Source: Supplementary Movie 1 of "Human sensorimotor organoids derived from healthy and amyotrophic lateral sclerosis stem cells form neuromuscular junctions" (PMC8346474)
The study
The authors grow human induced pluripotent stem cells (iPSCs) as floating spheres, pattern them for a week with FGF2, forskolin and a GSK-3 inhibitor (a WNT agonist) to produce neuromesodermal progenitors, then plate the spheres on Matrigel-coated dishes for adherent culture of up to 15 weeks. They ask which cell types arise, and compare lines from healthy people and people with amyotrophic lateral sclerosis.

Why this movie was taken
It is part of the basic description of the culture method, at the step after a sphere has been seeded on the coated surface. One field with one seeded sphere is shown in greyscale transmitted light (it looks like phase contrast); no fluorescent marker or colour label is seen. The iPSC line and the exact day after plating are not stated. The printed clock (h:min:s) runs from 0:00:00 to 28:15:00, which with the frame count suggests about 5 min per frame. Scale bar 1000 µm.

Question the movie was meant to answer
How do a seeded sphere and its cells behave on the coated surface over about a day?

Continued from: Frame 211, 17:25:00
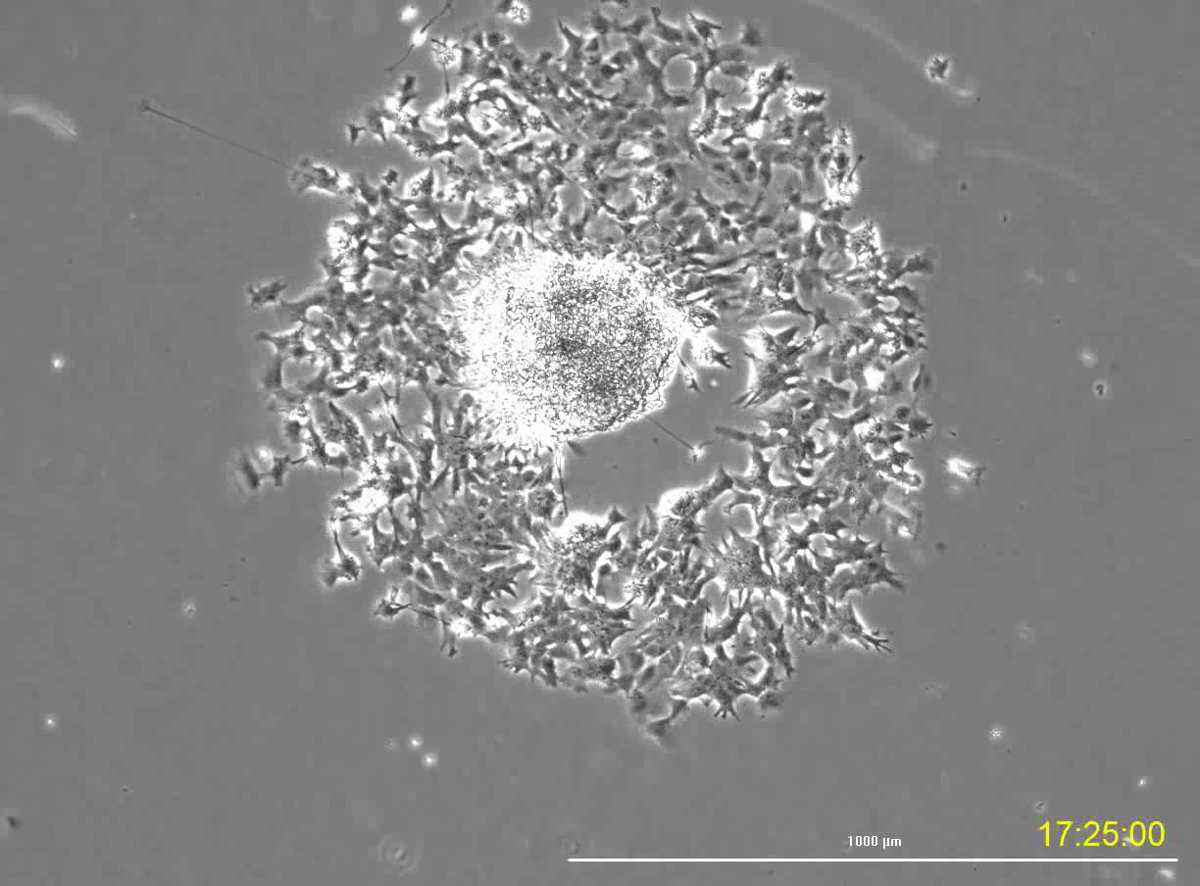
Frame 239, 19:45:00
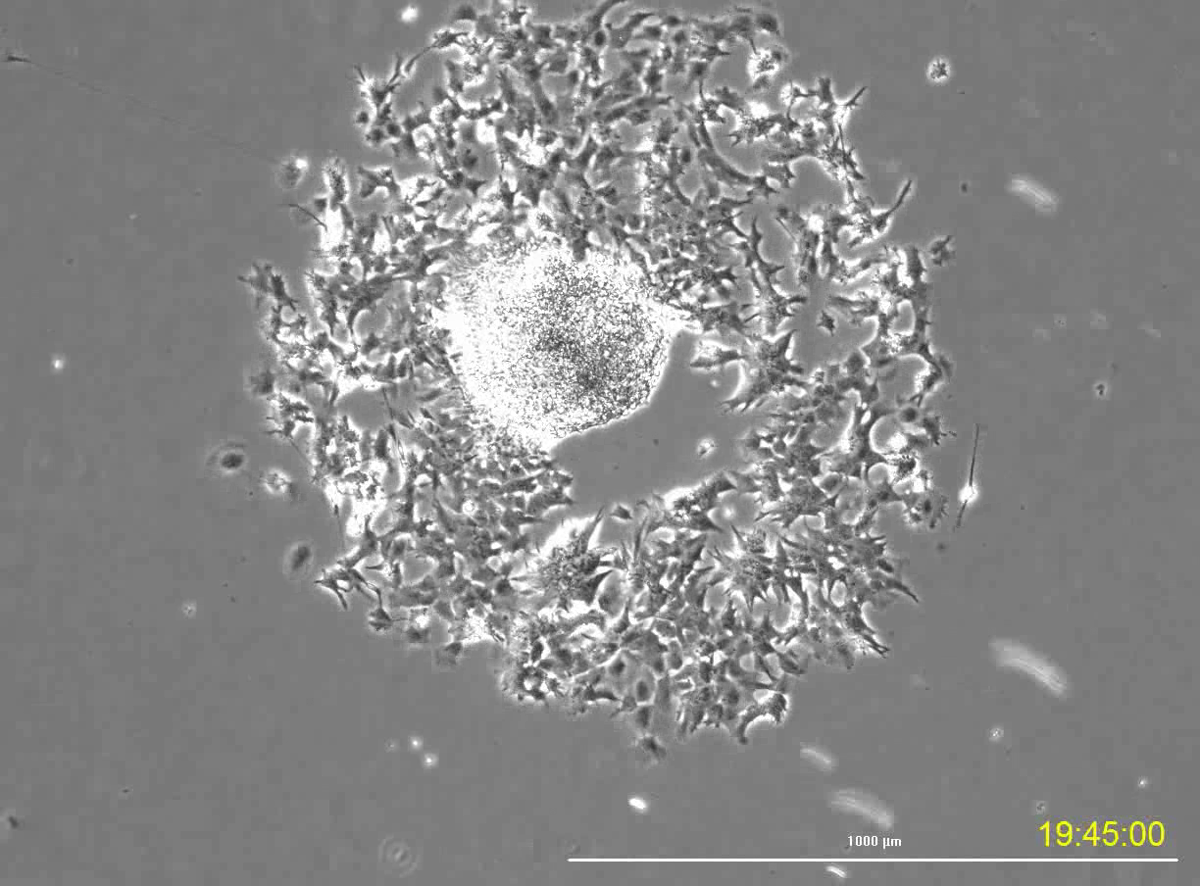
The sphere's core reattaches only at its upper corner. The small fan of cells there meets the halo by about 18:35, then mostly joins it, leaving the corner drawn out as a short bridge. Elsewhere the exposed edge stays smooth and the wound-like gap stays open. The last fine strands across it are lost by about 18:35, so cohesion probably still outweighs spreading there. The core's interior also drifts about 20 µm away from the gap, toward its attached flank, so cells still gripping there probably pull the loosened mass along.

The halo loosens into cords around enlarging holes, most clearly beyond the gap, while its rim there advances about 30-40 µm. Cells are probably spreading faster than arrivals or division can fill in. The larger stranded clump flattens further, and several single cells now lie outside the rim.

The rim's long process reaches roughly 490 µm. Its tip gains about 200 µm by 19:00, then slows, while its shaft thins and the cell body at its base rounds and separates from the halo. An active, pulling tip fits this, but whether it is a neurite remains unproven.

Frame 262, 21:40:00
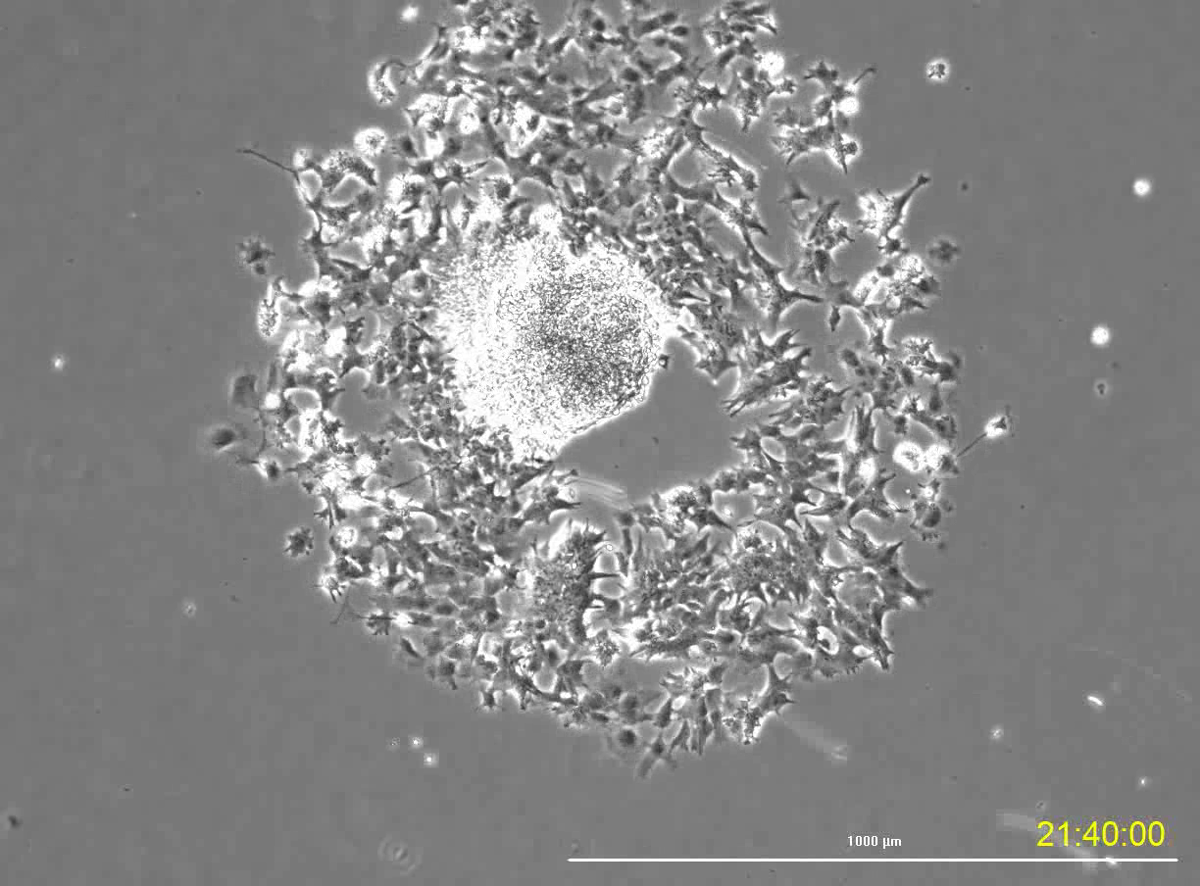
The sphere's core slides slowly toward the flank where it is attached and stays smooth where it is free. Its interior and the middle of its exposed edge both shift about 10 µm that way, while the attached flank's radial fringe gains only about 10-20 µm, so the core is displaced more than widened. The exposed edge straightens and stays almost bare of spreading cells. Grip therefore probably pulls the core and favours cell release, while cohesion holds the free edge.

The outer rim nearly stalls. Beyond the upper bridge, a hole in the halo breaks open to the outside, leaving small islands. From about 20:45, bright rounded bodies accumulate, mainly on the attached side. They could be dividing, dying or detaching, since no division is resolved.

The long process parts from its cell. Its shaft fades in the middle by about 20:00, leaving a stub at the halo, while the tip balls up, then re-extends at both ends by 20:50. At 21:35 its rear has recoiled about 140 µm outward within 5 minutes, and by 21:40 the piece has left the field or detached. The tip thus probably grips and pulls by itself, as a fragment or as a small cell; cells without nuclei can still migrate on flat surfaces (PMC7500557). Across the halo, a separated cell's body travels about 120 µm to where its leading process had reached, trailing a process behind it. This supports process-led migration, so long processes here need not be neurites.

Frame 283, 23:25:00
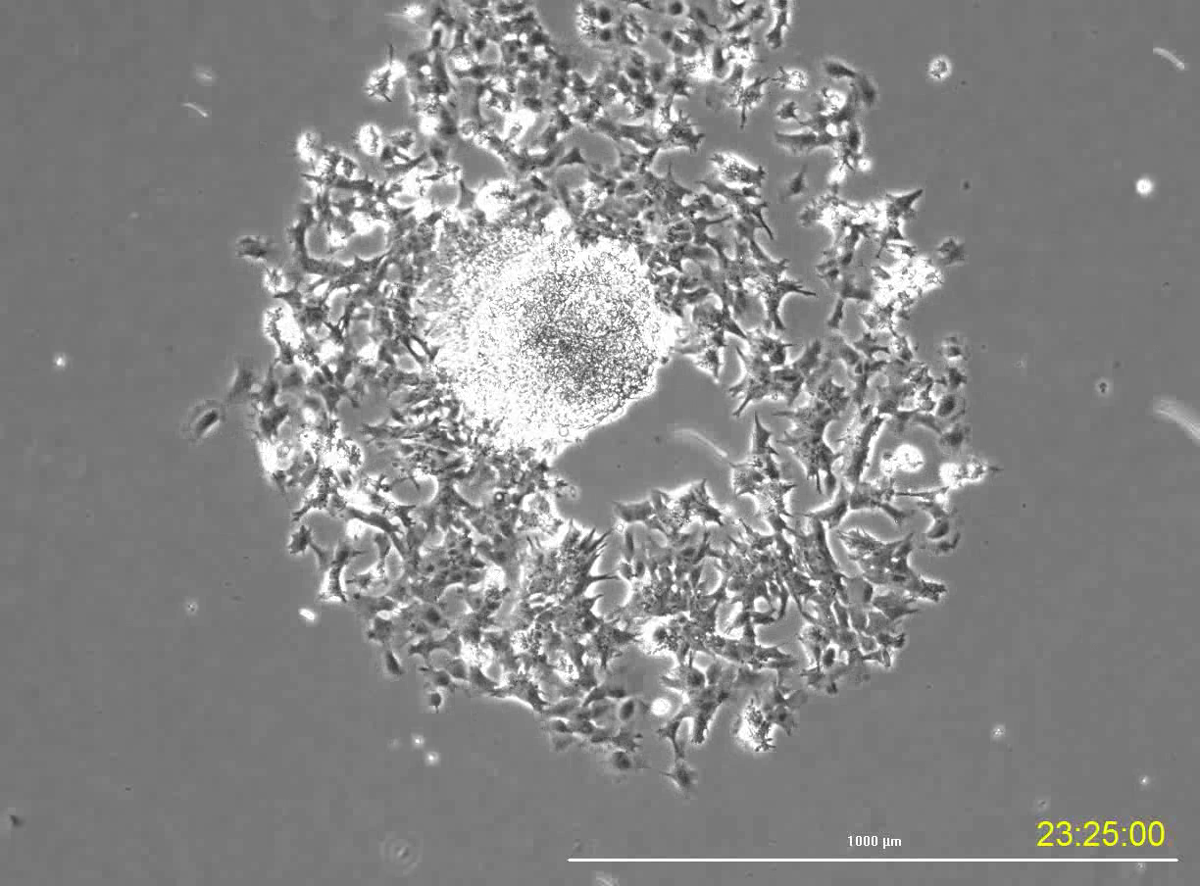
The sphere keeps shedding tissue where it is anchored, while its torn edge still does not heal. The core's attached flank spreads another 20-30 µm, and its fringe of radial cells stays dense. The free edge remains smooth, and the upper bridge shows no further advance into the gap. This supports the idea that existing grip favours release, while cohesion, probably with cortical tension, holds the bare edge. The halo does not close the gap either: cells at its lower corner draw back, enlarging it slightly.

The halo remodels more than it expands. Its rim gains about 20-40 µm at the bottom and little elsewhere. A hole beside the attached flank partly fills, while another widens above the core. Such local exchange needs no net growth.

Outward migration is also reversible. The outlying cell returns about 90 µm to the rim by 22:35, mostly between about 22:10 and 22:25, as its trailing process shortens. A tether that still grips rim cells could have pulled it in. A fine process on the opposite rim shortens, then is gone by 23:25. Some rounded cells become ruffled or spread, so not all were dying; division remains unresolved.

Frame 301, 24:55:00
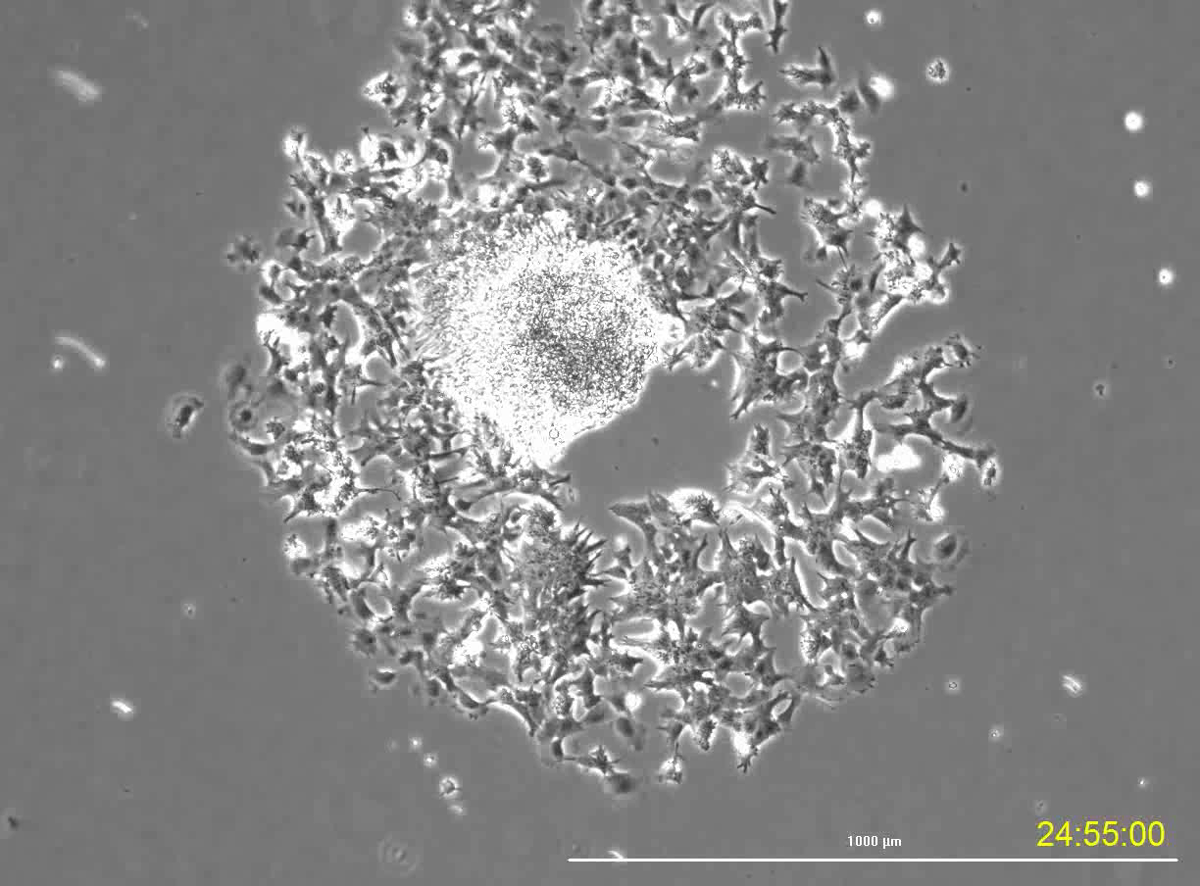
The sphere's core is becoming more lopsided and moves as a mass: it spreads where it is anchored, while its torn side follows without releasing cells. On the attached flank, its edge and fringe of radial cells push up to about 20 µm further over the halo. Core tissue shifts about 10-15 µm the same way, and the free edge recedes by a similar amount. That edge flattens between the two corners still joined to the halo, keeping a slight bulge in its middle and a hollow near the lower corner. An edge flattening between anchors fits tension along the margin, probably actomyosin, but the visible drift of core tissue explains part of its retreat. Spiky halo cells face the gap without crossing it.

The halo keeps opening into branched cords. Beyond the gap, a notch cuts inward from the rim by 24:55, while the rim beyond the attached flank gains about 20-30 µm and the bottom stalls. Several bright, rounded or clumped areas become less prominent beside spread cells, consistent with re-spreading, but detachment could also explain some losses. Division remains unresolved.

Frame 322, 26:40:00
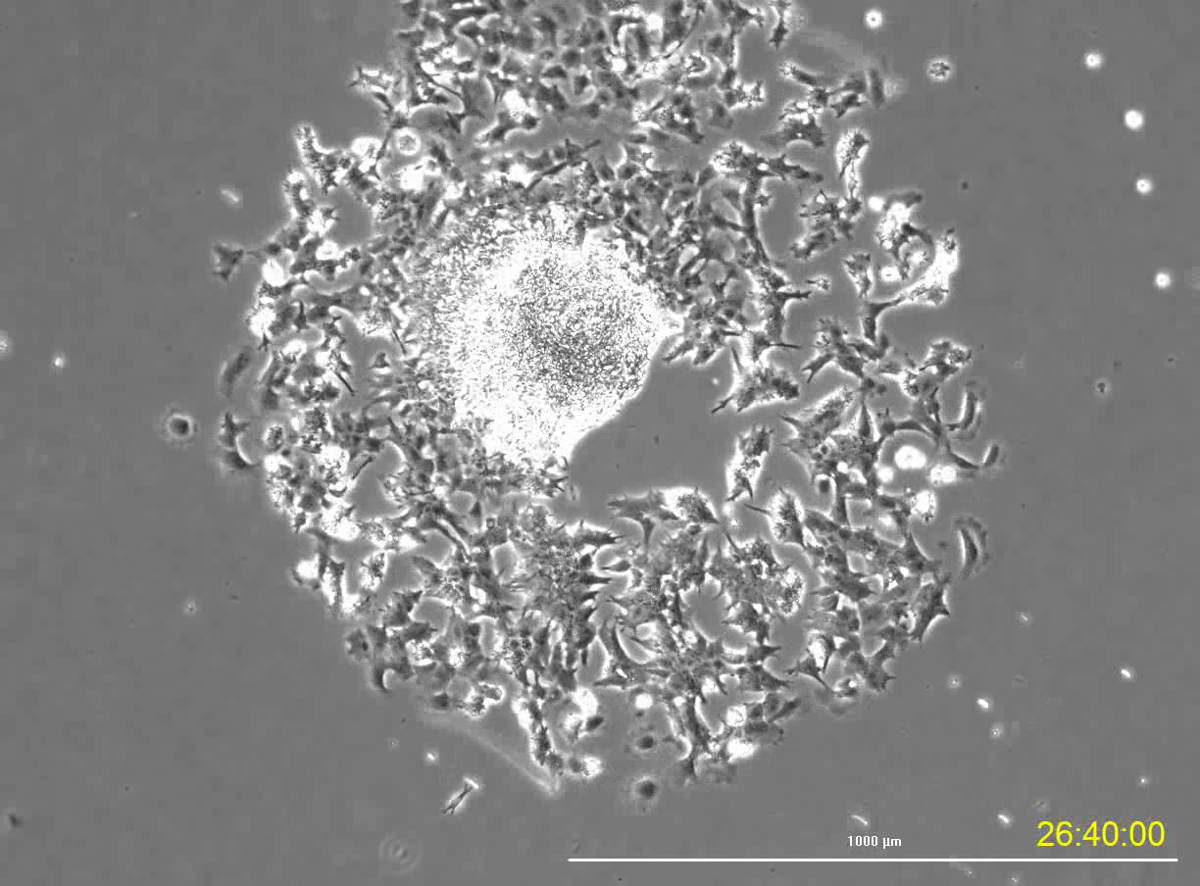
The halo now behaves more like separate moving clusters than a coherent sheet, while the core almost holds its shape. The core's free edge stays smooth and its two corners remain anchored, so tension and grip appear roughly balanced. The attached flank keeps its radial fringe, but I see no clear further widening.

On the far side of the gap, one group of cells loses its neighbours by about 25:45 and stands almost isolated, opening the gap into spaces in the halo behind it. Nearer the upper rim, a chain of cells breaks up and part of it compacts into a lone clump. Cells probably pull on weak contacts faster than new cells replace them.

The overall rim gains little. Individual cells still leave it: one moves about 40 µm outward and adopts a crescent shape, suggesting a broad lamellipodial front instead of a long leading process. Two bright spheres in the halo persist and become smoother, which favours detachment or death over brief mitotic rounding, though their fate is unresolved.

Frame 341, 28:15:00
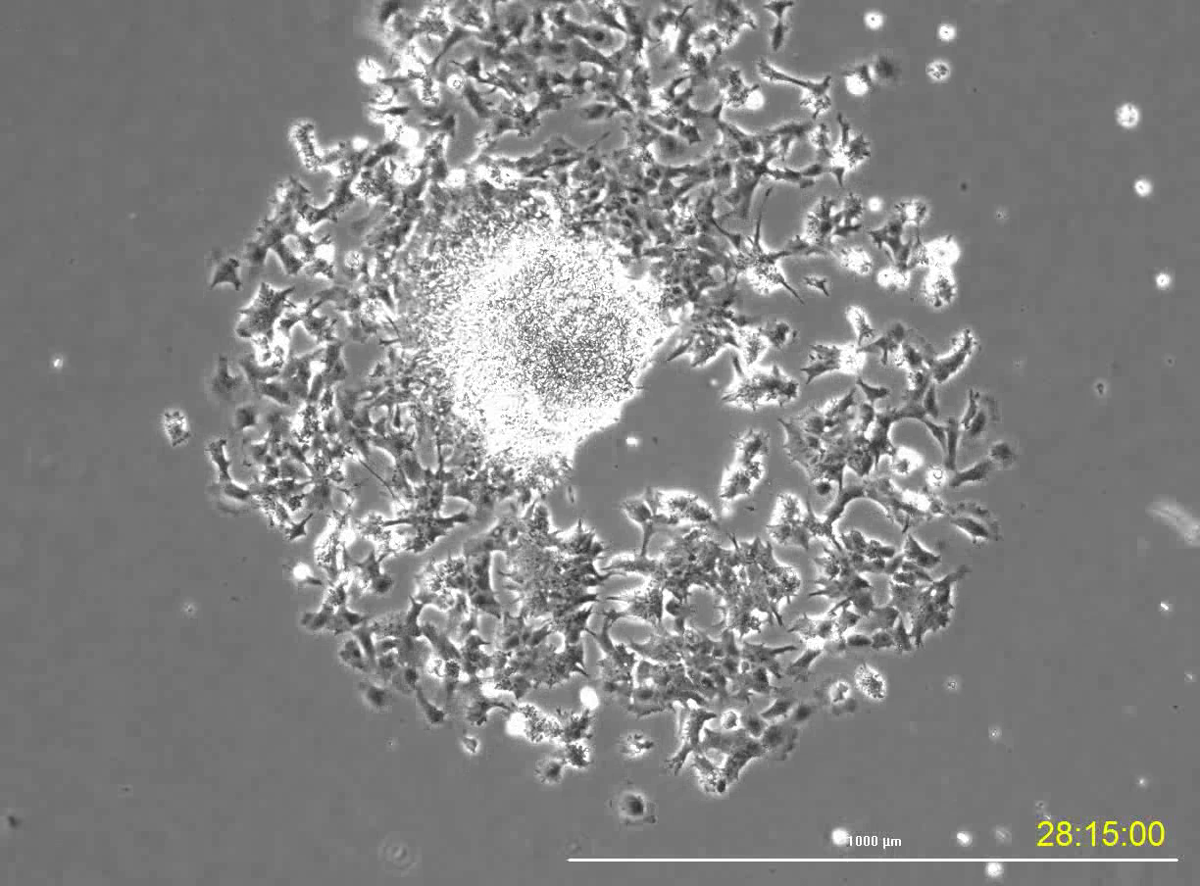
The sphere ends the movie still feeding its anchored side, with the torn side unhealed. On the attached flank, spread cells fill several holes and bright clumps become sparser. The rim there gains about 20 µm and meets some outliers, which fits cell release and re-spreading, though division may add cells.

The core's free edge stays smooth and nearly straight, without sending cells into the gap. Its middle recedes slightly while its lower stretch pushes out by about 10 µm, and core tissue still drifts about 10 µm toward the attached flank. The margin is therefore not simply held still between its anchors: core tissue probably flows while cohesion still blocks spreading.

Elsewhere the halo keeps fragmenting. Beyond the upper bridge, a curved cord breaks by 27:10 and its outer end becomes a bright clump, as expected if cells contract after losing contacts. Another cell stands outside the lower rim by 27:25, while the crescent-shaped cell regains contact. Over the day, outgrowth is thus collective, uneven and reversible; cell fates remain unresolved without markers.

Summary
The sphere behaves as two coupled tissues: a cohesive, thick core under tension and a motile halo gripping Matrigel. At 0:00 it is already attached, and spindle-shaped or stellate cells surround it. By 8:00, radially aligned cells line much of the core, which probably feeds the halo, although division could contribute. The halo widens from about 820 µm to 960 µm at 8:00 and 1320 µm at 28:15. Its upper rim leaves the field, so total area is unknown.

Between 11:35 and 15:50 the core compacts and tears from the halo along one flank. Its last lower corner lets go between 15:45 and 15:50 and springs back about 120-150 µm, leaving some clumps behind; stored tension, probably from actomyosin, fits this. Cells spread from one corner and bridge to the halo by about 18:35, but the bare gap persists and later enlarges. From 17:25 the core's interior creeps about 60 µm toward its anchored flank, which keeps releasing cells, so part of that flank's advance is displacement of the whole core. From about 19:45 the halo loosens into cords and clusters. Individual cells leave, round up, re-spread and rejoin throughout.

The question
For this one sphere, the movie clearly answers how it behaves over a day: it stays a thick core while cells spread outward collectively but unevenly, with some moving singly. Frames 0:00, 8:00 and 17:25 show halo expansion, and 14:25–15:50 show the core tearing free and recoiling. Frames 23:25 and 28:15 show continued spreading on the anchored side, an open gap and a fragmenting halo.

Mechanism is answered only partly, because migration, division and death are not separated, and tension is inferred from recoil. Initial attachment came before the clock's zero, cell fates are unmarked, and one sphere cannot show whether tearing is typical.

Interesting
1. The torn edge remains mostly smooth for over 12 hours while the attached flank releases cells and the core creeps toward it. In other aggregates, substrate adhesion expands a monolayer while stress through cadherin contacts pulls tissue back (PMC11285874). Here existing adhesion may permit spreading, or cohesion and altered Matrigel may block it. I am confident of the asymmetry, not its cause. Laser cuts, low-dose blebbistatin, and matrix and integrin staining would test this.

2. A rim process reaches about 490 µm, then its shaft fades in the middle by about 20:00. The tip piece balls up, re-extends at both ends and recoils outward before it is gone at 21:40. Another cell's body moves about 120 µm to where its leading process had reached, then returns about 90 µm to the rim. Some processes may therefore guide or tether migrating cells instead of becoming axons. I am fairly sure of the parting and the tip's own motility, and unsure whether the piece is a severed fragment or a small cell. Sparse membrane and nuclear labelling with tracking, then TUBB3 and mesenchymal marker staining, could decide.

3. The halo changes from mesh to cords and clumps, with more bright rounded bodies late. Weakening contacts, differentiation, mitosis, death or imaging stress could explain this. I am confident of the change and unsure of its cause. Cadherin, nuclear and caspase reporters, with unimaged controls, would help.

